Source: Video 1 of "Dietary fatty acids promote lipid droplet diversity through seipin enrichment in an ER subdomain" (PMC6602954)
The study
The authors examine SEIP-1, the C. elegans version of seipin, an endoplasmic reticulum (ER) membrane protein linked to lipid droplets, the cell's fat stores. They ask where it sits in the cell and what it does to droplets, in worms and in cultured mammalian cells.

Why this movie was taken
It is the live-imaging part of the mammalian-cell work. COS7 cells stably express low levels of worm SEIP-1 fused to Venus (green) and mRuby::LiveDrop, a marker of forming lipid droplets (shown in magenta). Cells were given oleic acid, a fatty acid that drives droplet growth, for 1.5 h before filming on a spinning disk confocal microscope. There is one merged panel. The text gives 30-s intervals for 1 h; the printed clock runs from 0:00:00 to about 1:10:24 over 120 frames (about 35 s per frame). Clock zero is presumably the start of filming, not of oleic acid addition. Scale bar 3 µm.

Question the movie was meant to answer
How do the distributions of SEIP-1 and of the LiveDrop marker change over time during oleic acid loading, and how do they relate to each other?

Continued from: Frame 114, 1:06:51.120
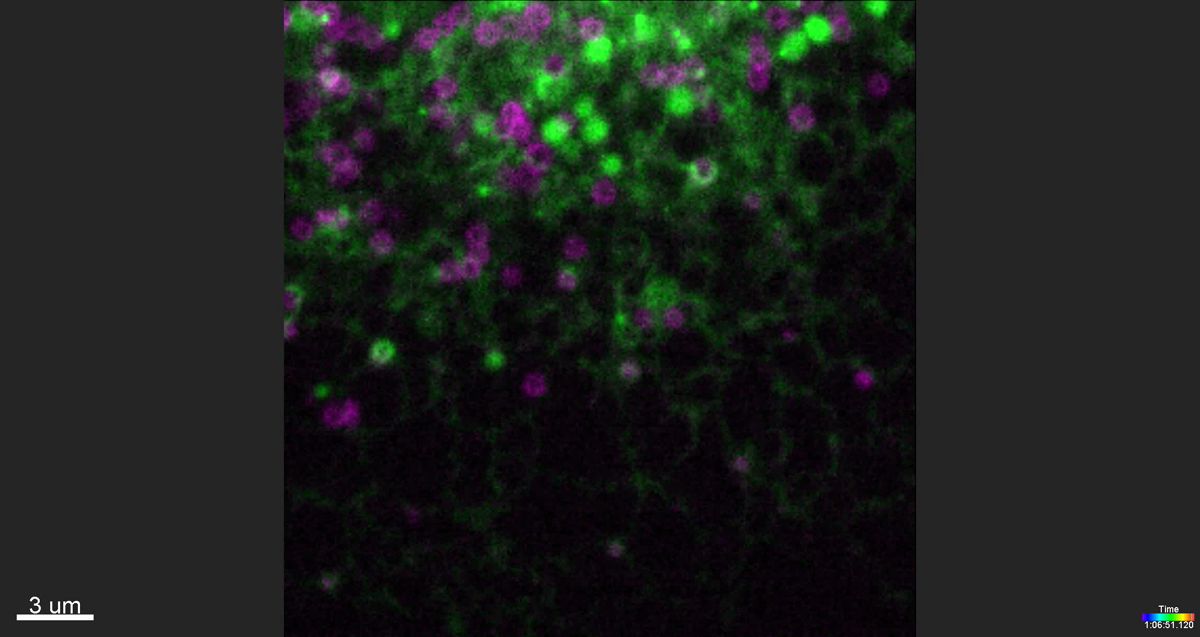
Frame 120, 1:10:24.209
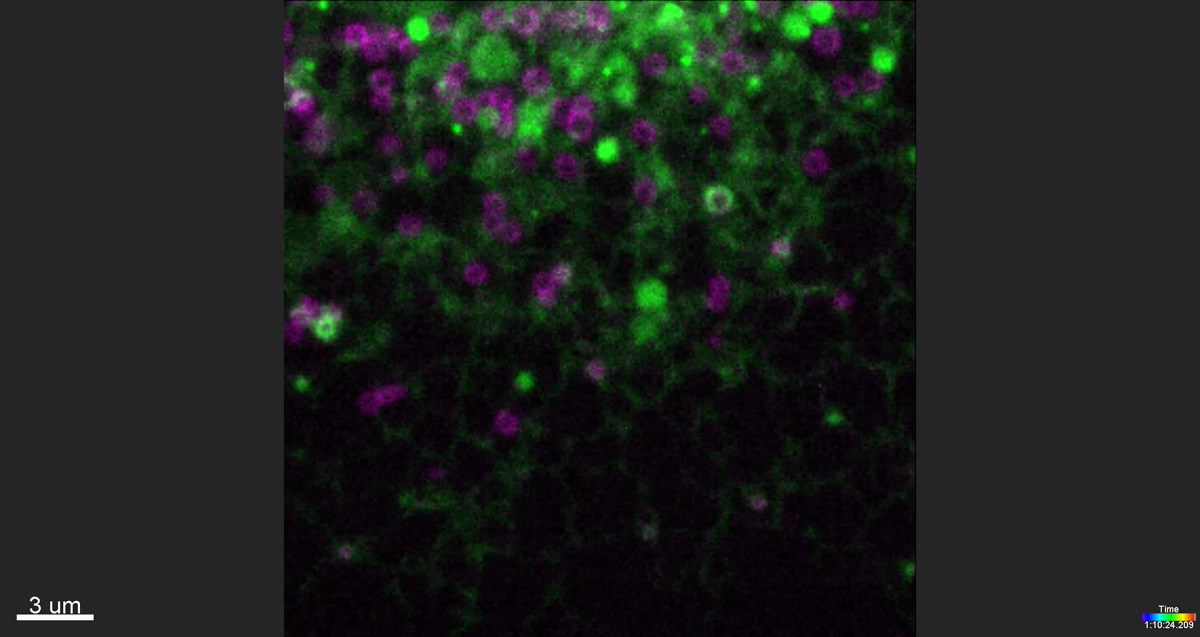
SEIP-1 ends the movie held around a small subset of droplets while most of the stored fat carries little. The tracked droplet, now at the dense ER edge, keeps a nearly complete SEIP-1 shell at every step, so its enrichment is stable. The smaller, brightly shelled droplet farther out keeps its shell even as it moves roughly 2–3 µm, most of it within one half-minute, and docks against a cluster of droplets. Some members of that cluster already carried SEIP-1 crescents before contact, so their overlap need not have come from the newcomer; others stay mostly LiveDrop-labelled. Shells therefore travel with particular droplets, and nothing here requires exchange on contact. A smaller neighbour of the edge droplet looks paler by the end, perhaps gaining SEIP-1, though a passing tubule could explain it.

A solid SEIP-1 body leaves the dense ER, moving about 4 µm or more outward, mostly early on, without a LiveDrop rim. It probably is a mobile folded or protein-rich domain.

Elsewhere a droplet pair stays two-lobed and a short column repacks, again docking. Other small peripheral droplets still carry both signals without clear growth in these minutes. The brightly shelled droplet is the one that has visibly enlarged over the movie, so SEIP-1 marks a selected subset in which at least one member has grown.

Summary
COS7 cells store oleic acid as triacylglycerol, which ER enzymes make and which buds off as droplets. Seipin is known to act at ER–droplet contacts. By clock zero, storage is well advanced: LiveDrop marks many droplets about 0.5–1 µm across, while SEIP-1 fills the ER from its dense region to its peripheral tubules and a few compact masses. Over 70 minutes the droplets repeatedly cluster, line up and separate (for example 0:02–0:13), so contact is mostly reversible docking; I saw no convincing fusion, and typical separate droplets stay near 0.7 µm. Two SEIP-1-carrying droplets stand out. One, a small droplet with SEIP-1 from the start, nearly loses it around 0:17, regains it, and shows a nearly complete ring from about 0:45; it drifts to the dense ER edge and keeps its shell to 1:10:24. The other is a tiny focus of both markers followed from about 0:22. Its LiveDrop profile widens from about 0.5 to 0.75 µm while SEIP-1 rises into a bright shell about 0.9 µm wide by about 1:02. Compact SEIP-1 bodies without LiveDrop rims are present early and about twice as many from about 0:38. The peripheral network fades, through bleaching, focus, redistribution or a combination.

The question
The movie answers this partly. SEIP-1 changes from largely ER-wide (0:00, 0:04:38) to ER plus rings or shells on a small droplet subset (0:45–1:10:24, clearest from 1:01). LiveDrop stays on nearly all droplets, increasingly visible as rims (0:12:20, 0:31:18), although it dims to about a third. The two therefore overlap selectively: most LiveDrop droplets never gain a SEIP-1 ring, and the shells that form do so on droplets that had carried some SEIP-1 long before. SEIP-1 reaches slightly beyond LiveDrop, suggesting an ER domain around the droplet, but near the resolution limit. Worm tissues show SEIP-1 cages around a droplet subset (PMC9015696). The movie cannot show whether SEIP-1 drives droplet formation or growth, because filming began late and there is no control lacking SEIP-1.

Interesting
First, a small SEIP-1-positive focus becomes a larger shelled droplet (0:22–1:02) while typical droplets do not change in width. In fly cells, LiveDrop puncta grow after meeting seipin foci (PMC5035145). I am confident of the growth and SEIP-1 gain, but it rests on one droplet, and which comes first is open. SEIP-1 depletion, pulse-labelled fatty acids and faster volumetric imaging would test it.

Second, compact SEIP-1 bodies without LiveDrop rims become more numerous and spread outward (0:38 onward; 1:10:24). They may be folded ER, protein aggregates or degradative compartments. I am fairly sure they increase, although the bright early ER could hide some, and I do not know what they are. Correlative electron microscopy, a second ER marker, LAMP1 and monomeric-tag or untagged SEIP-1 would test this.

Third, droplets form rows and clumps that come apart without visible fusion (0:07–0:13, 0:57–1:07). Microtubules or ER tethers could organise them. I am confident docking is reversible, but unsure of the cause. Labelled microtubules, nocodazole and motor inhibition would separate these explanations.

